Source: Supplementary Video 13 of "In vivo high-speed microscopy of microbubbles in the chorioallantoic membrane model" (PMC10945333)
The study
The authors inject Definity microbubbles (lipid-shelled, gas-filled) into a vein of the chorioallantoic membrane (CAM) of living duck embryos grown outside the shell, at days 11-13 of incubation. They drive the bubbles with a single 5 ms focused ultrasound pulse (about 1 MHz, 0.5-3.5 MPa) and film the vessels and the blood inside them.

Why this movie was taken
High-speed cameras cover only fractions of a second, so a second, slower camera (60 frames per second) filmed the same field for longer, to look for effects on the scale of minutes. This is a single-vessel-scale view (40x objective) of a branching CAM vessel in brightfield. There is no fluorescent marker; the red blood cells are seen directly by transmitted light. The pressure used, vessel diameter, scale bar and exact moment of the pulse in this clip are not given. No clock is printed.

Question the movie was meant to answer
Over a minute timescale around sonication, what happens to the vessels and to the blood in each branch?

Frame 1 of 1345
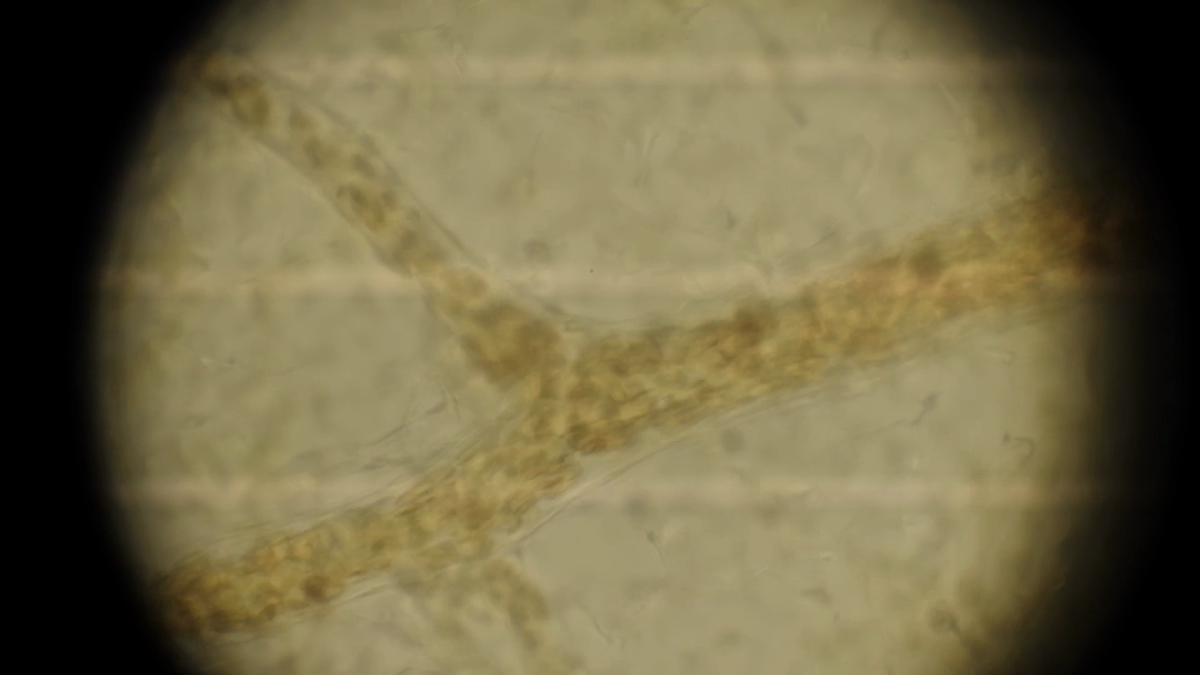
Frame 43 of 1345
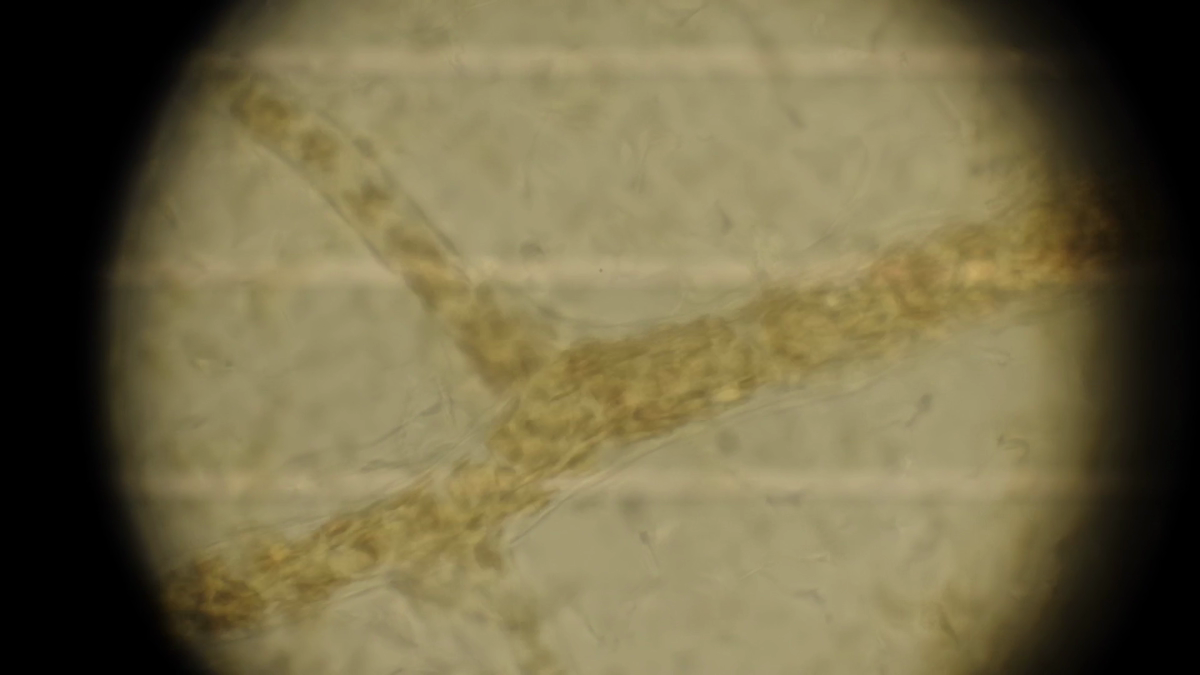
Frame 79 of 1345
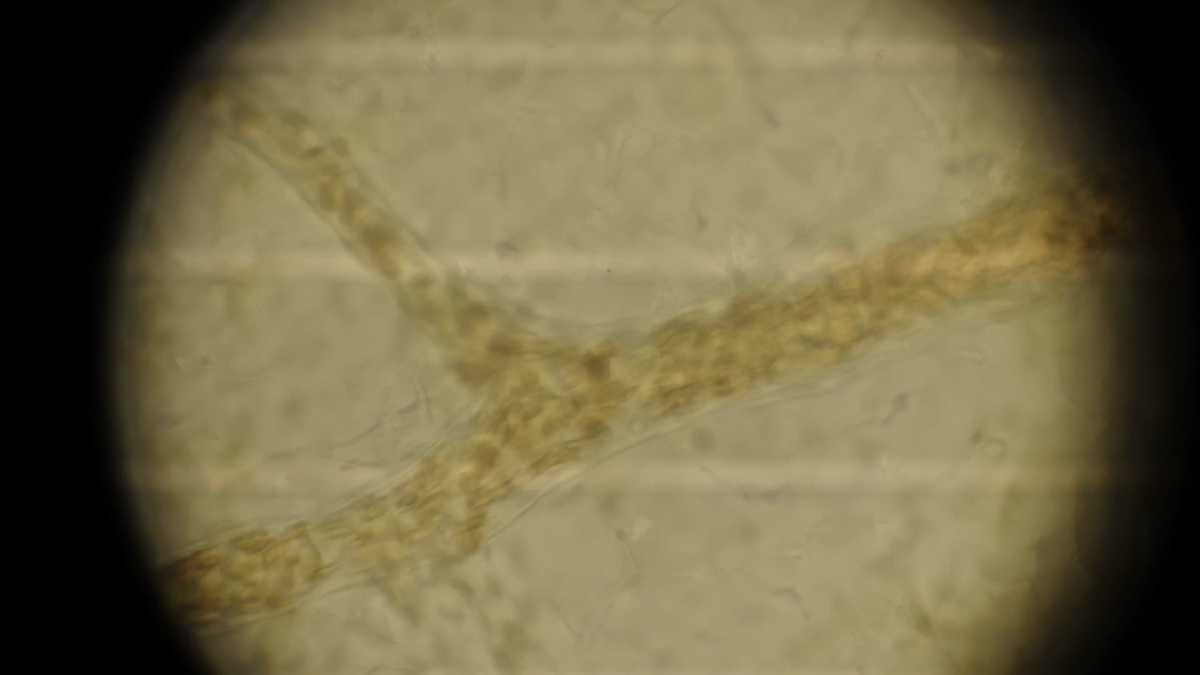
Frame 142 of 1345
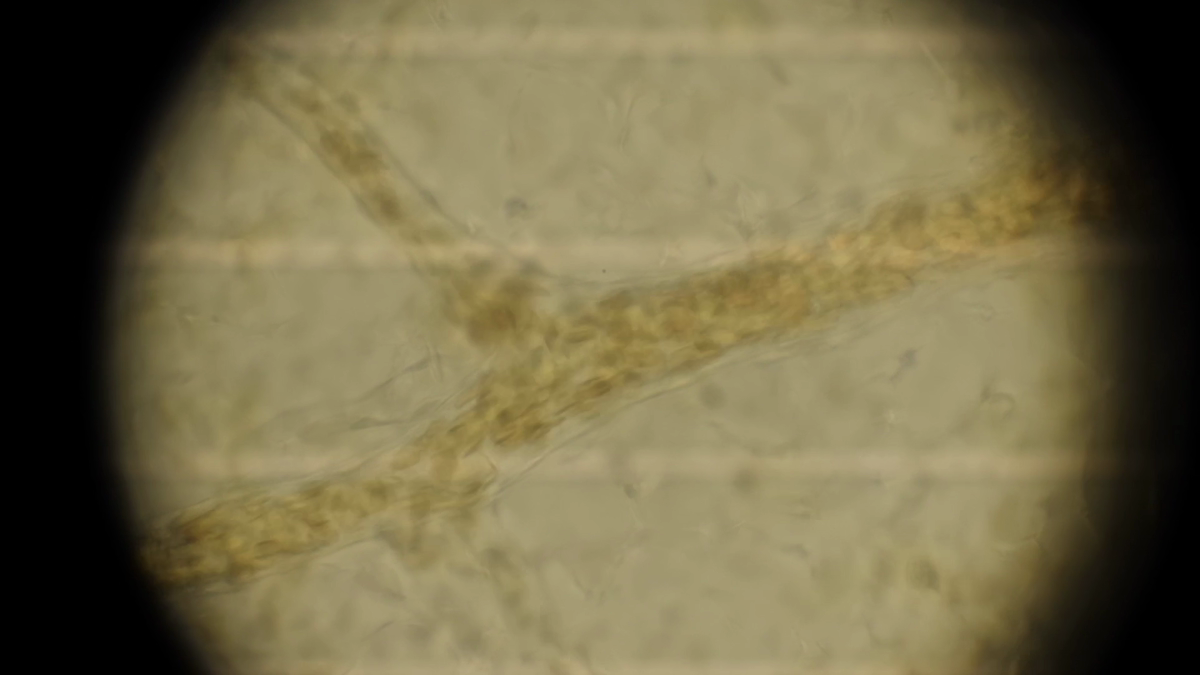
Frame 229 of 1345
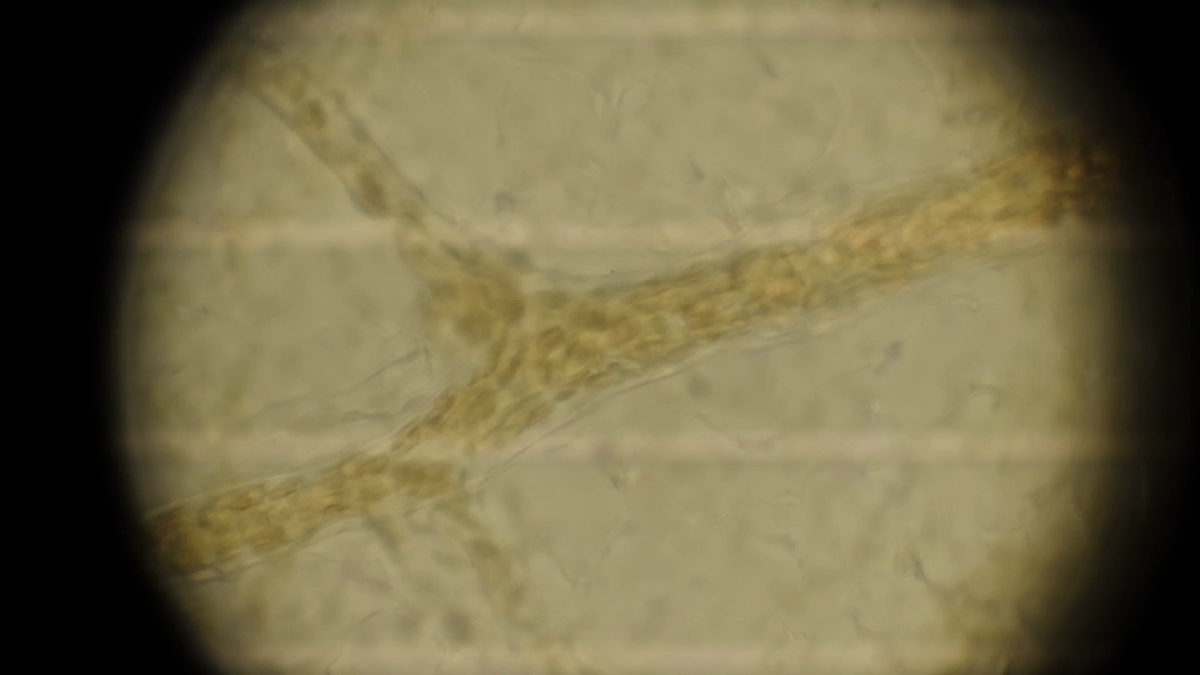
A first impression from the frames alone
All measurable branches narrow smoothly together, with no starting event in the clip. Seen: the upper branch and both main-vessel limbs lose roughly a third of their width, while stroma on opposite sides of the main vessel approaches. Narrowing is already under way in the earliest interval, so the trigger may precede the clip. Inference: conducted mural contraction, or passive recoil after pressure loss through bleeding elsewhere. The shared timing argues against a squeeze by the junction mass alone. How strongly CAM vessels of this age and size can contract is not established here.

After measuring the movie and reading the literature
Vessel junction narrows after ultrasound, as authors marked
After an ultrasound and microbubble pulse, a small membrane vessel and its side branch shrink by roughly 35-55% over the clip; the authors already marked this as vessel constriction, and a sister movie suggests part of it could be the vessel settling back from a sudden widening.

The cause cannot be tested here: no pre-pulse frames, sham membrane or pressure reading exist. What can be tested is whether the vessels narrow, and they do. After removing stage drift, edges close at 7 of 7 sites in this one junction: 42-54% at five main-vessel sites and 35-47% at two upper-branch sites between frames 1 and 874. Two colour measures agree at all five main sites (27-49%; 0.61-0.78 of start), but not in the branch, where cells disappear and only the wall lines carry the result. Independent of vessel edges, tissue pairs across the main vessel approach in 6 of 6 cases and same-side pairs stay put in 7 of 7; across the branch only 3 of 5 approach. Focus or zoom is therefore excluded for the main vessel and less firmly for the branch.

'Together' is approximate. All sites fall from the first frames, so the start precedes the clip. Both branch sites reach 75% of their fall before all five main sites, but at 50% one main site precedes one branch site. Cells in the left limb and mid right limb still move at the end, while the far right limb may slow and the branch nearly stalls. That argues against complete loss of driving pressure, not against a partial fall.

Sister movies give context. Video S8 repeats the narrowing (stem -43%). Video S7 has an abrupt event, inferred to be the pulse, at which 3 of 3 sites dilate and then slowly narrow; only 1 of 3 ends below its starting width (right limb 88, 121, then 79 px). Video S9 stays dilated over its few seconds. A clip cut after such an event would show smooth narrowing with no trigger, much of it return to baseline. The first reader did not list this rival. Here the fall is larger than recovery from an S7-sized dilation would give, and Fig. S8C's 0 s panel looks by eye as wide as frame 1 (unmeasured).

The source paper has the core. Fig. S8C, from this junction, carries vasoconstriction arrows on the upper branch and right limb, and Video S8's legend names global vasoconstriction from downstream leakage. New here are only the left limb, the time course and the tissue approach. Flow arrows show one vessel dividing into two, so it is probably an arteriole (inference). A mouse tumour study, PMC9800738, reports constriction within 30 s of sonication.

Verdict: real, already marked by the authors; contraction, recoil and recovery not separated; low novelty.

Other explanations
1) Passive recoil from pressure loss (bleeding, altered resistance). For: shared early fall; blood leakage marked at the junction in Fig. S8C; the authors link S8's global narrowing to downstream leakage; R far texture becomes steadier, consistent with slowing. Against: cells in R mid and L still move at the end, so driving pressure is not abolished. A partial fall is not excluded. About 0.3 as main cause.
2) Recovery from pulse-induced dilation alone. For: S7, where 2 of 3 sites do only this. Against: size of the fall and the 0 s panel. About 0.1.
3) Travelling constriction. Branch sites reach 75% first, but at 50% R3 precedes U1 and there is no ordered delay along the main vessel; onset is outside the clip. Untestable; under 0.1.
4) Squeeze by the junction mass. Against: R3 and L2, the outer sites, narrow 42%. Under 0.05.
5) Focus, drift or cell loss. It does corrupt colour widths in the branch, and 2 of 5 stroma pairs across the branch do not approach, so it is less firmly excluded there. For the main vessel three width measures and 6 of 6 stroma pairs argue against it. Under 0.05 main, about 0.1 branch.
6) Handling or cooling without sonication. Cannot be tested. About 0.05.

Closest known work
Nearest: PMC10945333 (opened, the source). Same junction, constriction marked on two of the three limbs; left as new are only the third limb, the widths over time and the stroma approach.
PMC9800738 (opened at keyword passages; same institutions): mouse dorsal skinfold tumour vessels, 1-3 MPa ultrasound with microbubbles; constriction and dilation of at least 10% often within 30 s, clots, flow shutdown, transient shutdown possibly from vasoconstriction. Same kind of effect, different tissue and species.
PMC4696805 (opened at keyword passages): chick CAM arteries show visible pulsatile wall motion, veins negligible; bears on distensibility only.
PMC9265041 (abstract opening in search only): gas-challenge vasoreactivity of tumour grafts on the CAM.

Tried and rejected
Half-maximum and equivalent colour width in the upper branch: unreliable once cells thin out. Stroma patches UR3, U2 and UR2 lost or shifted lock, and D3 and D6 were left out of stabilisation. Axial kymographs for cell speed: too fast at the decoded rate, replaced by texture correlation with static stroma as control. Heartbeat as a clock: weak 3.4 Hz peak (if 60 fps) in one segment among stage motion. Video S7 vertical-thickness decay fit failed and was replaced by perpendicular profiles. Exponential time constants not used: they trade off with the plateau level. Matching the 0 s panel of Fig. S8C to frame 1 could not be done numerically; eye only.

